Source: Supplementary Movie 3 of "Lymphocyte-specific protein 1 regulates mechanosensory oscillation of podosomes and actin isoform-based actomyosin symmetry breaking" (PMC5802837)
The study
The authors ask what lymphocyte-specific protein 1 (LSP1), an actin-binding protein, does in macrophages made from human blood monocytes. They look at the actomyosin cytoskeleton, cell migration and podosomes, which are small adhesion structures with an F-actin-rich core.

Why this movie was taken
It belongs to a set of three comparing control siRNA (Movie 2) with two different LSP1 siRNAs (Movies 3 and 4). This cell was treated with LSP1 siRNA #1, transfected about 72 h later with Lifeact-TagRFP, plated on a glass-bottom dish and filmed after overnight incubation. Single panel, grey scale: brightness reports F-actin (Lifeact), so podosome cores appear as bright dots. LSP1 itself is not shown. Spinning disk confocal, 37 °C, one frame every 60 s for about 1 h (60 frames); the clock is printed top right. Scale bar 10 µm.

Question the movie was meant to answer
In a macrophage treated with LSP1 siRNA, how are podosomes and groups of podosomes arranged, and how, if at all, does this arrangement change over one hour?

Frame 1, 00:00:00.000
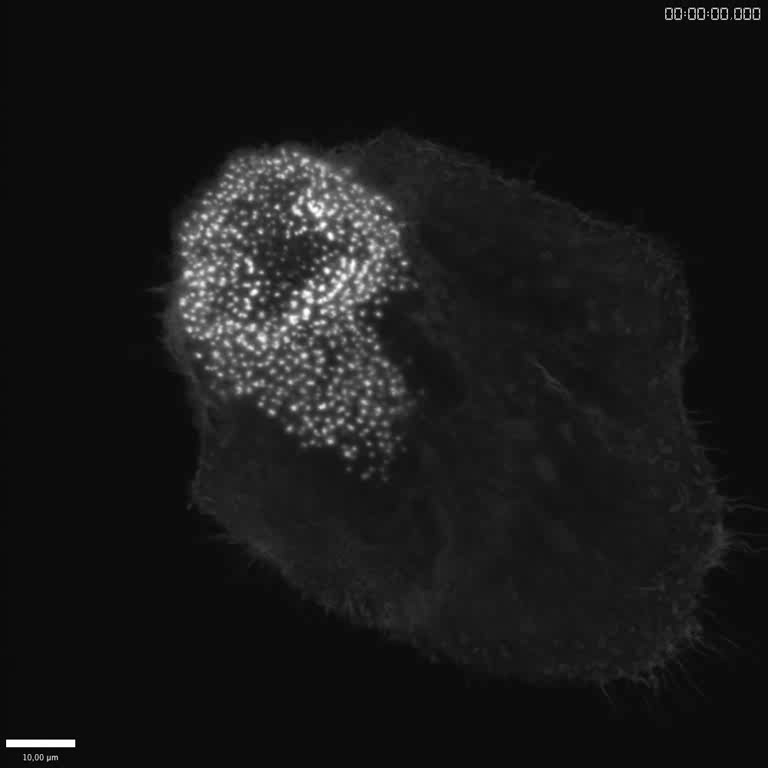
This macrophage has gathered hundreds of podosomes into one large group on one side of its ventral surface, leaving the rest of the adherent area almost free of them. From other work, each podosome has an Arp2/3-nucleated F-actin core, surrounded by integrins and adaptors such as talin and vinculin. Contractile actomyosin cables link neighbouring podosomes. Cores usually turn over within minutes, so a group persists or shifts according to where new podosomes form, split and dissolve. Macrophages use them to grip, sense and degrade matrix.

Lifeact reports the cores, packed roughly 1–2 µm apart. The group comprises a rounded field near the cell edge, denser around a sparse centre, and a lobe reaching toward mid-cell. Some cores are fused or aligned in short rows, perhaps through splitting or crowding. Elsewhere the cell remains widely spread, with faint cortical actin, few fibres and thin filopodia or retraction fibres on the far margin.

LSP1 siRNA should reduce this actin-binding protein, though knockdown cannot be verified here. The movie asks whether such a cell holds or redistributes its podosomes. One frame shows asymmetry, but not whether the group is stable, moving or due to LSP1 loss.

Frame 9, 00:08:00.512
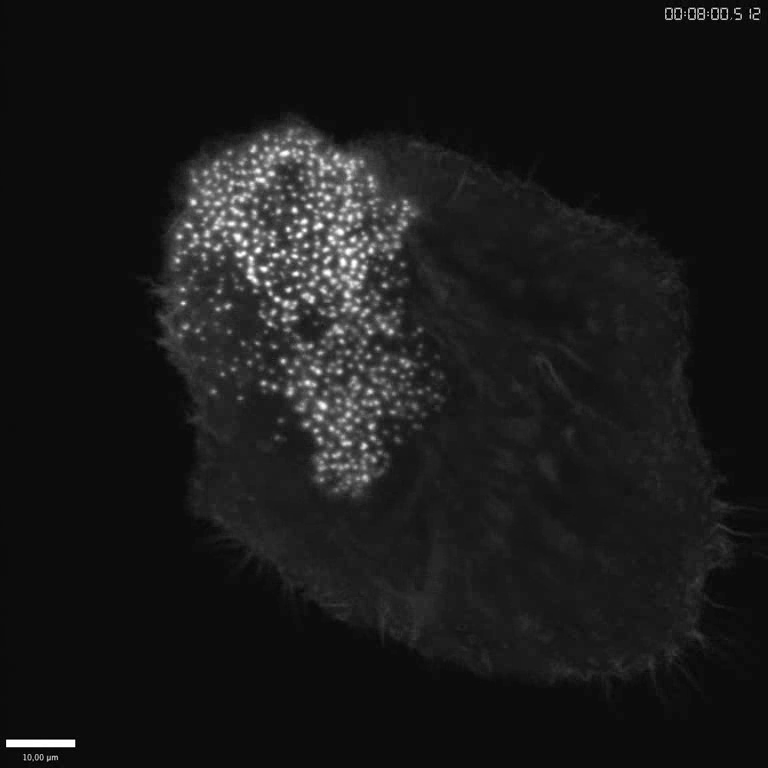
The macrophage is rapidly remodelling its podosome group while the rest of the cell stays spread and nearly podosome-free. The sparse centre of the rounded field empties until about 4 min, leaving a sharp ring. Diffuse F-actin flashes there at 1, 3 and 5 min and is largely gone at 2, 4 and 6 min; only after the third flash do discrete cores fill the space, by 7 min. The haze is probably actin polymerising in brief pulses at the ventral membrane, most of which fail to make cores. The true rhythm may be faster than one frame per minute can show, and an overlying actin structure is also possible.

The outer flank then loses most of its cores, largely between 7 and 8 min. The cell edge there hardly retracts, so local disassembly is more likely than detachment. Meanwhile the lobe, nearly separated at 4–5 min, reconnects and gains cores toward mid-cell, and the edge beside the rounded field protrudes about 3–4 µm.

The group is therefore shifting through regional assembly and loss, probably from coordinated actin and contractility changes. LSP1's part needs the control.

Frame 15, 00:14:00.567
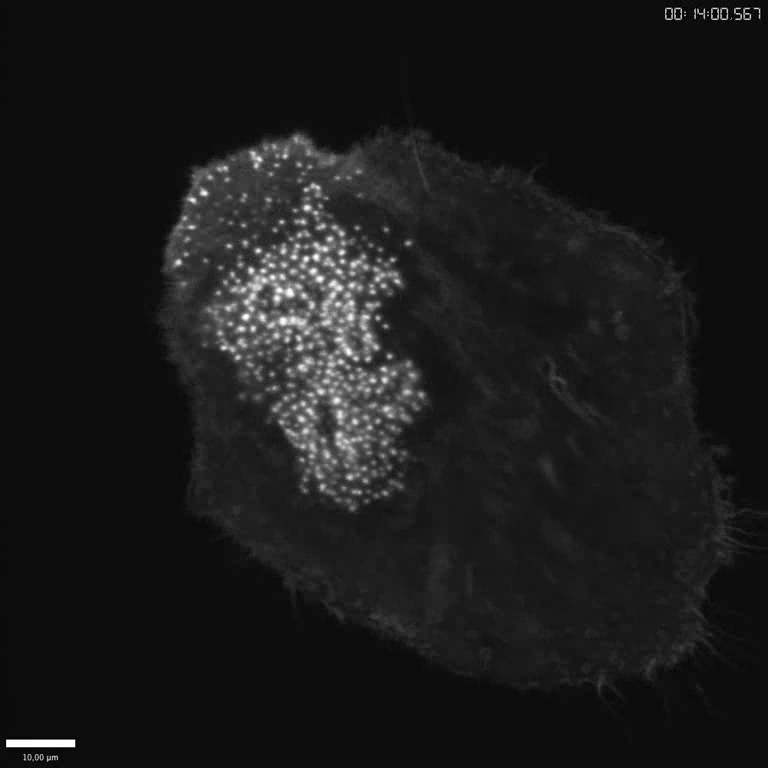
The macrophage relocates its podosome group inward, away from the cell edge. First the bridge between field and lobe thins on its inner side (9–11 min) and the lobe becomes sparse, then by 12–13 min cores refill it into one continuous band. The largest change comes between 13 and 14 min: the rounded field loses most of its cores within a minute, leaving scattered ones along the margin and a diffuse F-actin haze, while the mid-cell group broadens toward the outer flank and becomes denser.

Such fast, regional loss suggests coordinated core disassembly, probably triggered by a shared change in actomyosin tension or Rho-family signalling. Some cores may also be drawn inward, but individual ones cannot be followed at 60 s intervals. The adjacent edge has pulled back a few micrometres and become more angular, so the earlier protrusion was not sustained; this would fit local contraction. The rest of the cell remains spread, and the group persists while its members and position change.

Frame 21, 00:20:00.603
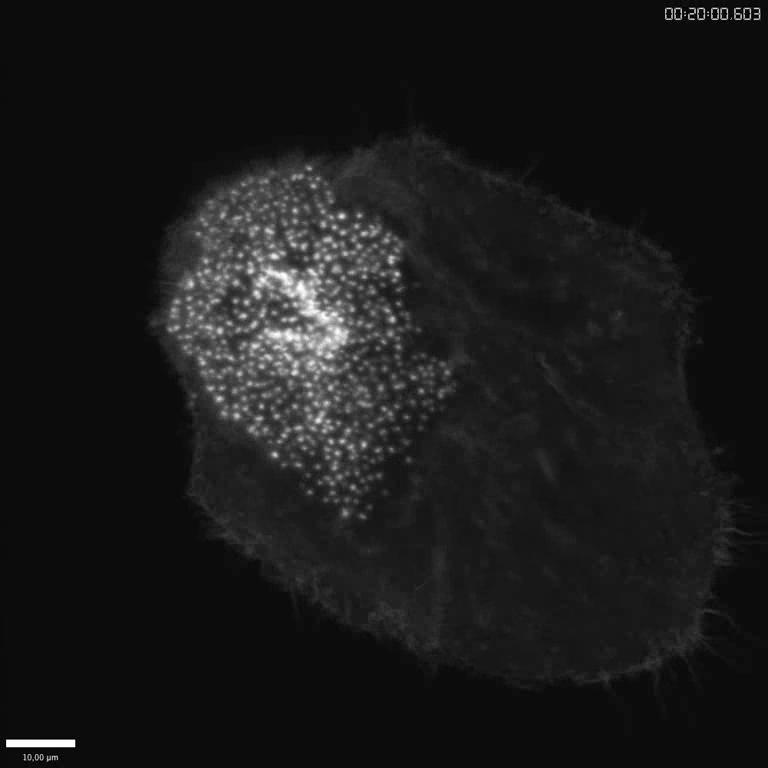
The macrophage rebuilds its podosome group out to the cell edge, so the inward relocation described earlier was temporary. The last marginal cores mostly dissolve by 15–16 min, while the angular edge pulls in a further 3–4 µm and smooths into an actin-lined arc by 17 min. Retraction following core loss fits cortical tension acting on an edge that podosomes had helped to hold. New cores then spread outward, and between 18 and 20 min many small, dim ones fill the hazy zone near the margin, probably freshly nucleated by Arp2/3, as the edge recovers 1–2 µm. Cores that had simply slid outward would be unlikely to appear so small and dispersed.

Meanwhile, the group opens a second hole in its middle, small at 15–16 min and widest at 17–18 min, with bright, crowded cores on its rim. Loss inside with assembly outside resembles the expanding podosome rings of other cells. Yet cores refill most of this hole by 20 min, leaving a dense, partly fused F-actin band, perhaps from merging or splitting cores or the rims closing together. Clearing and refilling thus recurs, suggesting local feedback between actin assembly and disassembly. Without the control, it cannot be assigned to LSP1 loss.

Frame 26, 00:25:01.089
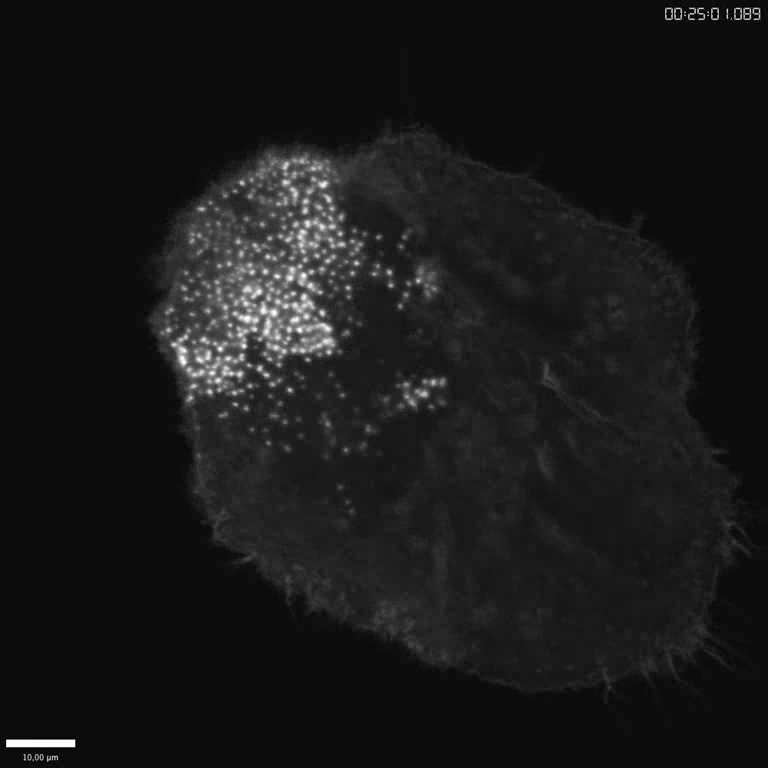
The macrophage now dismantles the mid-cell half of its podosome group and keeps the half nearest the cell edge. The dense, partly fused band at the group's centre is lost between 21 and 22 min, opening a hole roughly 10 µm across. Dim cores and haze refill much of it by 23 min, and by 24 min a tightly packed patch overlaps the site.

Meanwhile the inner part and lobe break into crowded islands, which mostly shrink or vanish by 25 min. The lower flank barely retracts, again favouring local disassembly over detachment. Near the outer margin, cores thin and then partly refill.

Newly rebuilt areas persist while their older neighbours dissolve. That suggests a travelling cycle of core assembly and loss, probably linked by actomyosin tension or Rho-family signalling. Crowding within islands could reflect contraction before dissolution, though cores cannot be tracked at this interval. The group's repeated regional turnover is clear; LSP1's contribution is not.

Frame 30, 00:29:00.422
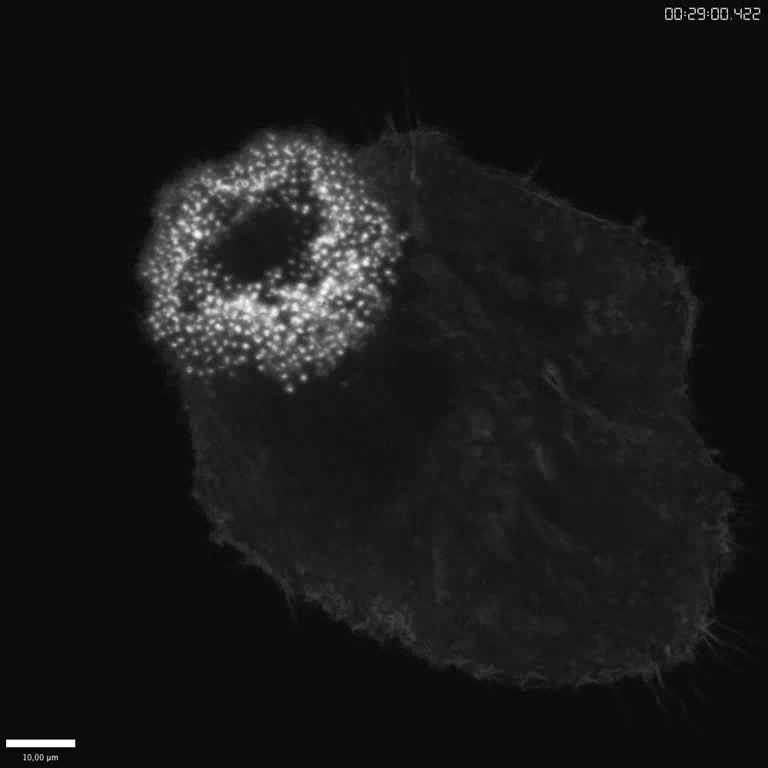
The macrophage has compacted its podosomes into one rounded field at the cell edge and then hollowed it into a ring. The mid-cell islands and stragglers almost all dissolve by 27–28 min. Meanwhile, new cores fill the sparse outer zone and extend the group's inner flank, making it nearly continuous by 26–27 min. Several small gaps open by 27 min, widen, and merge by 29 min into a core-free hole more than 10 µm long. The remaining central cores look small and dim at 28 min, which favours F-actin disassembly in place over cores simply sliding outward.

The ring broadens toward mid-cell and the cell edge protrudes a few micrometres, so assembly outside again accompanies loss inside, probably through local feedback among actin assembly, Rho-family signalling and tension. Because the hole partly occupies a recently refilled area, my earlier old-versus-new pattern is too simple. Recurrent ring formation is clear, but a fixed period or dependence on LSP1 is not.

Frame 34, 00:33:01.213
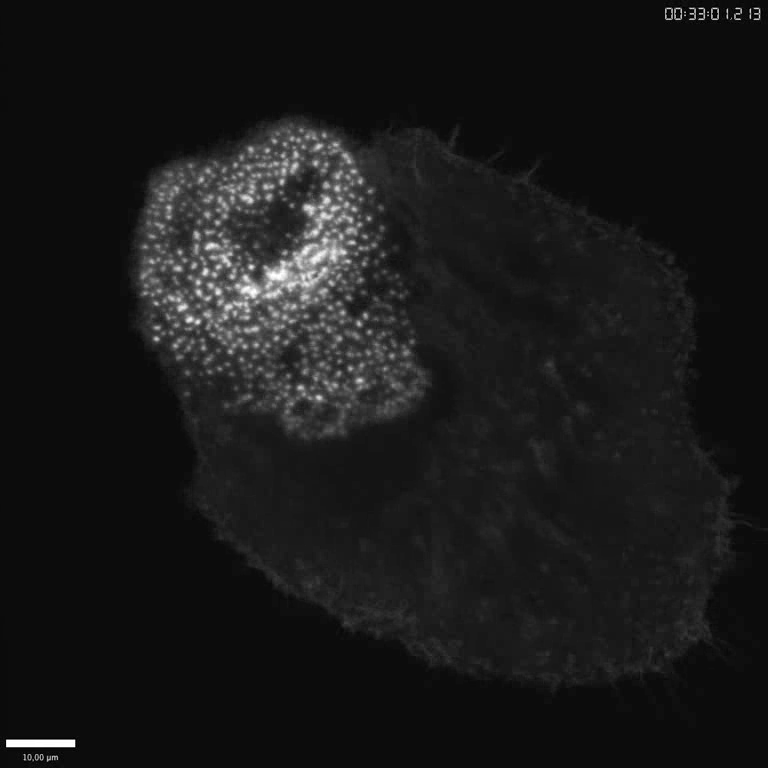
The macrophage is extending its podosome group toward mid-cell by building new cores at an advancing front, while it refills the hole behind. From 30 min a band of diffuse F-actin with small, dim cores spreads about 6–7 µm into bare ventral membrane, at roughly 2–2.5 µm/min once it is under way. By 33 min discrete cores occupy ground that was only hazy at 31–32 min. Unlike the brief pulses seen earlier inside the hole, this haze persists and gives way to cores, which supports polymerisation before condensation. The front probably behaves like the Arp2/3-driven actin waves known in other cells, although podosome splitting could contribute.

The hole gains dim cores at 30 min, loses most of them by 31 min, then fills mainly from its outer side. Its mid-cell rim becomes a bright, crowded band, perhaps through merging or contraction. Cores thin along the inner flank as the front advances, so gain and loss remain regional. The cell edge beside the field protrudes about 2 µm more, but the rest of the outline and the podosome-free area barely change, so the group extends without cell translocation.

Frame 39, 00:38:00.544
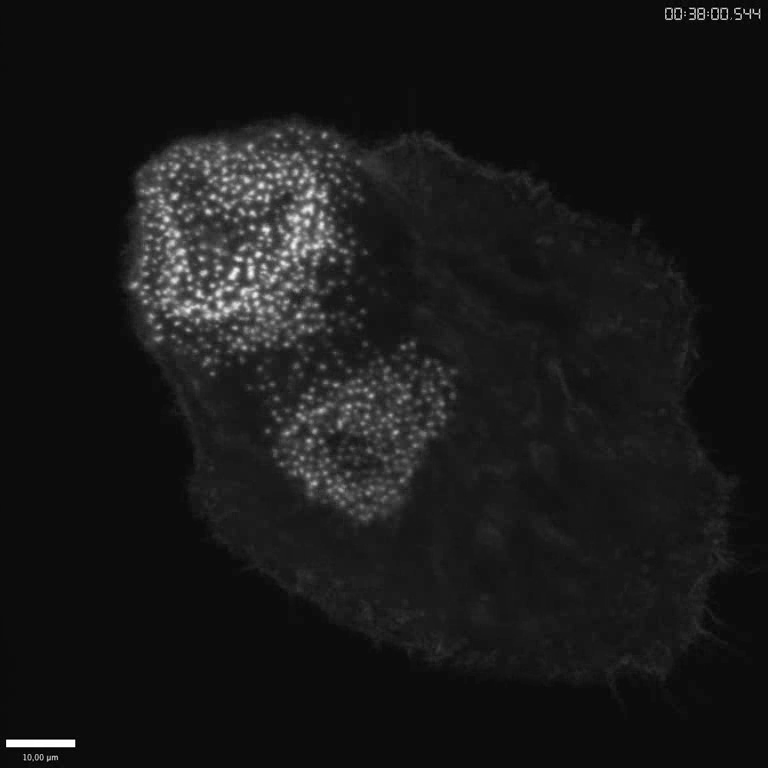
The macrophage is splitting its podosome group in two by building cores at the mid-cell front while dissolving those behind it. The front advances about 10–12 µm, fastest at 33–34 min (roughly 3–4 µm) and only about 1 µm in the last minute. Its hazy F-actin border gives way to discrete cores as it slows, further support for polymerisation preceding condensation. Trailing cores and the inner flank thin progressively, until by 38 min only scattered podosomes link the groups. The new group's cores are dimmer than the parent field's, perhaps because they are younger and hold less F-actin, and a small sparse centre opens within it by 37–38 min, so it begins to repeat the parent's hollowing.

In the parent field, the hole reopens at 35 min, shifts toward the outer flank by 36 min and largely refills by 38 min, while the crowded rim loosens. Its cell edge has bulged into an angular corner, about 8 µm farther out than at 25 min, so protrusion has accompanied the field's rebuilding there. Two regions thus cycle separately, suggesting that local actin and Rho-family feedback, rather than one cell-wide signal, sets the timing. LSP1's contribution remains untested here.

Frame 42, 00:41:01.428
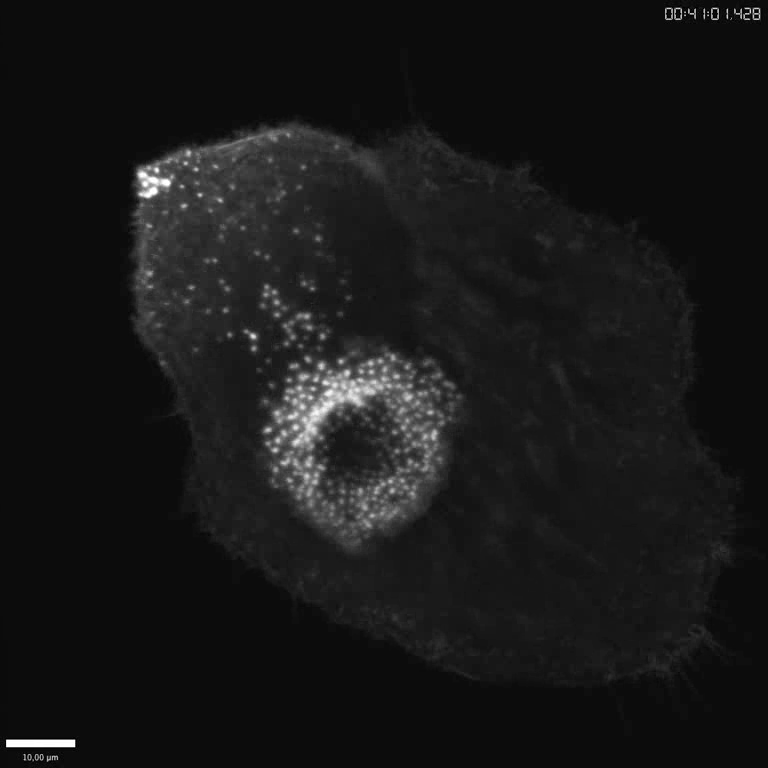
The macrophage has dismantled its parent podosome field and now keeps most podosomes in the mid-cell group. The parent's hole fills by 39 min, but the half facing mid-cell dissolves by 40 min, and loss then sweeps outward. By 41 min only scattered cores and one tight, bright cluster at an angular corner of the cell edge remain, and the clustered podosome number has roughly halved since 39 min. Survivors crowd before vanishing, and a thin F-actin line appears along the smoothed margin. Both fit local actomyosin contraction, though myosin is not labelled.

The mid-cell group meanwhile becomes a ring. Small, dim cores clear from its centre, leaving a hole about 10 µm across, while its front gains 3–4 µm behind a hazy border. The rim brightens, most strongly on the side facing the parent, which supports maturation of young cores. Brightening begins by 39 min but is steepest during the collapse: the ring's total F-actin rises by about two thirds from 39 to 41 min while the parent side loses over a third. That reciprocity makes recycling of released actin or other shared components plausible, alongside local control of where cores survive. LSP1's role still needs the control.

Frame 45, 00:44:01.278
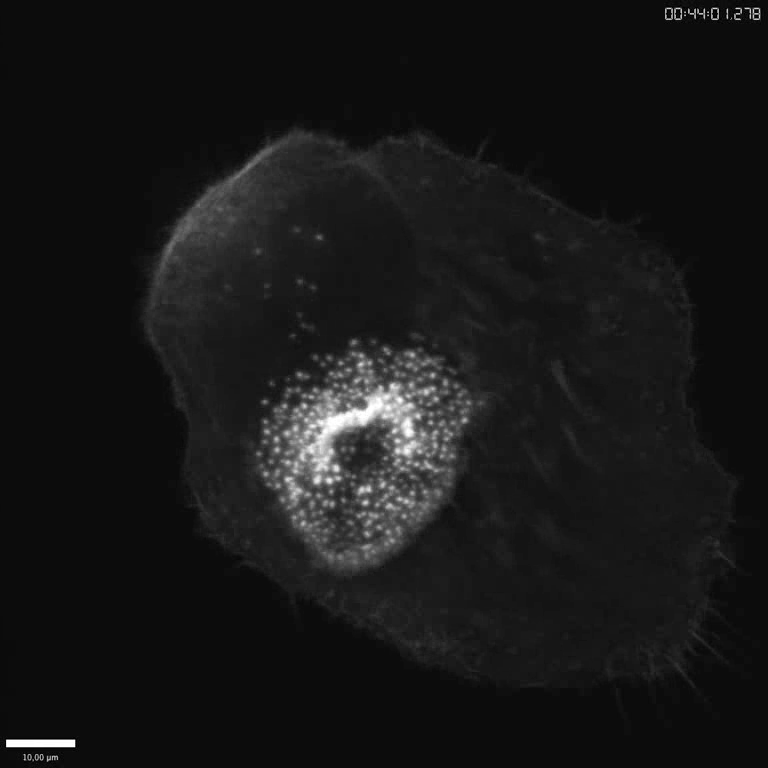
The macrophage finishes dismantling its parent field and pulls in the edge that field had occupied, leaving the mid-cell ring as its only podosome group. Most scattered cores vanish by 42 min. The corner cluster compacts, shrinks to a speck by 43 min and is gone by 44 min, while the corner retracts roughly 8 µm into a smooth, actin-lined arc. The cluster probably helped anchor that corner against cortical tension. The same edge pulled in and smoothed when its marginal cores dissolved at 14–17 min, whereas core losses along the lower flank left the margin in place. A few interior cores stay in place as neighbours disappear, favouring local disassembly over sliding there.

The ring's front gains another 3–4 µm behind its hazy border. Its hole shrinks from about 10 to 6–7 µm, refilling mainly from the front side, while the parent-facing inner rim fuses into a bright F-actin crescent by 43 min. Merging or contractile crowding could explain it. Cores outside it become more separate. Refilling beside a crowded rim repeats the parent's behaviour; dependence on LSP1 still needs the control.

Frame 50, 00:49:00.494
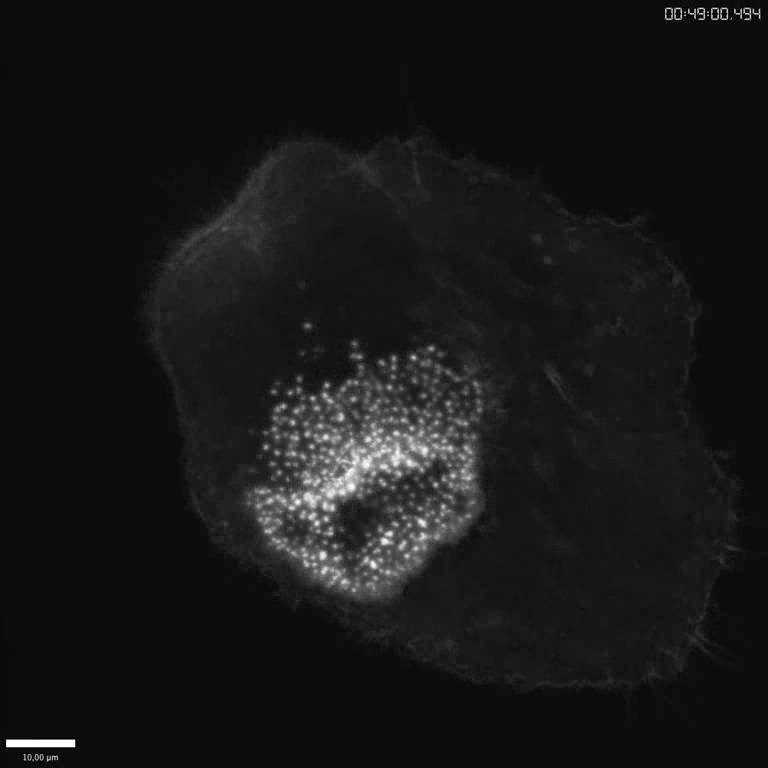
The macrophage is pushing its remaining podosome group toward the nearby cell edge as a travelling pattern, in which assembly, clearing and reassembly follow one another. The old hole fills by 45 min, while cores closer to the front disappear and open a new sparse zone that stretches to about 15 µm by 48–49 min. The fused F-actin crescent moves the same way, roughly 8 µm in 5 min, straightening and resolving into more distinct cores, with evenly spaced podosomes left behind it.

That movement makes my earlier explanation of merging or contractile crowding less sufficient: the crescent is probably a second wave of core assembly following a refractory, cleared zone, although sliding cannot be excluded. The hazy front advances more slowly, about 4 µm, so the band gains on it.

Behind the group, leftover cores dwindle, and the former parent edge buckles inward a few micrometres, probably because local adhesion is lost. Whether LSP1 loss shapes this cycling still needs the control.

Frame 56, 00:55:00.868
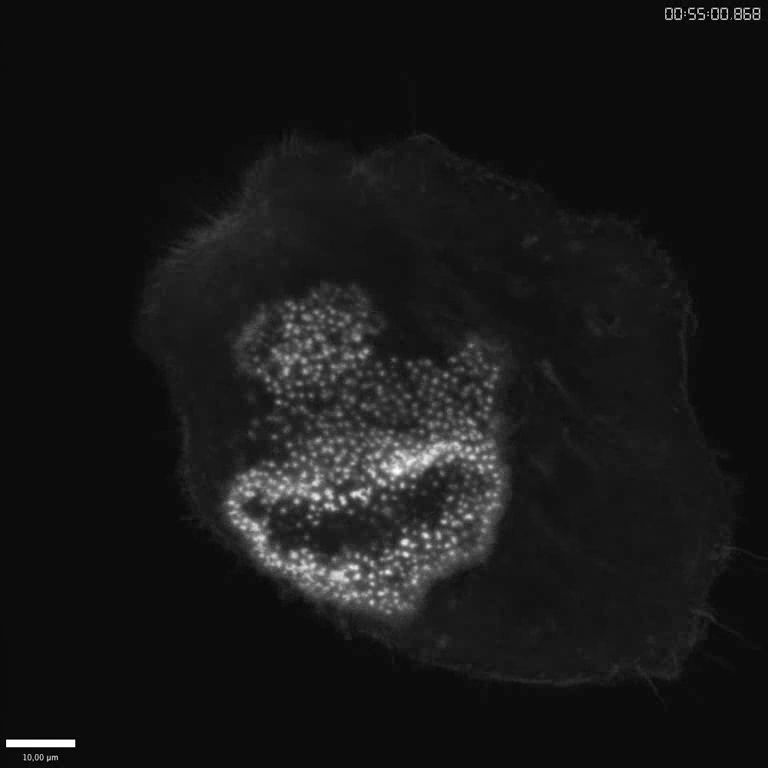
The macrophage is reseeding podosomes toward the region its parent field abandoned about 10 min ago. A few leftover cores gain neighbours by 51 min and grow into a rounded, core-filled group nearly 20 µm wide by 55 min, joined to the main group. Its hazy border fits spreading Arp2/3-driven assembly, perhaps templated by surviving podosomes. A second hazy patch at the group's mid-cell corner also resolves into cores, so the membrane behind a wave can become permissive again, probably after a refractory period.

Meanwhile, the ring widens about 3 µm on each flank and its hole stretches to roughly 25–28 µm, still dotted with cores. The bright band stalls, fragments on one side and stays crowded on the other, so my earlier picture of a second wave gaining on the front did not hold. Cores between the ring and new group dim, suggesting F-actin loss. The former parent edge loses its actin-rich arc and shows a fine fringe, possibly as cortical tension relaxes.

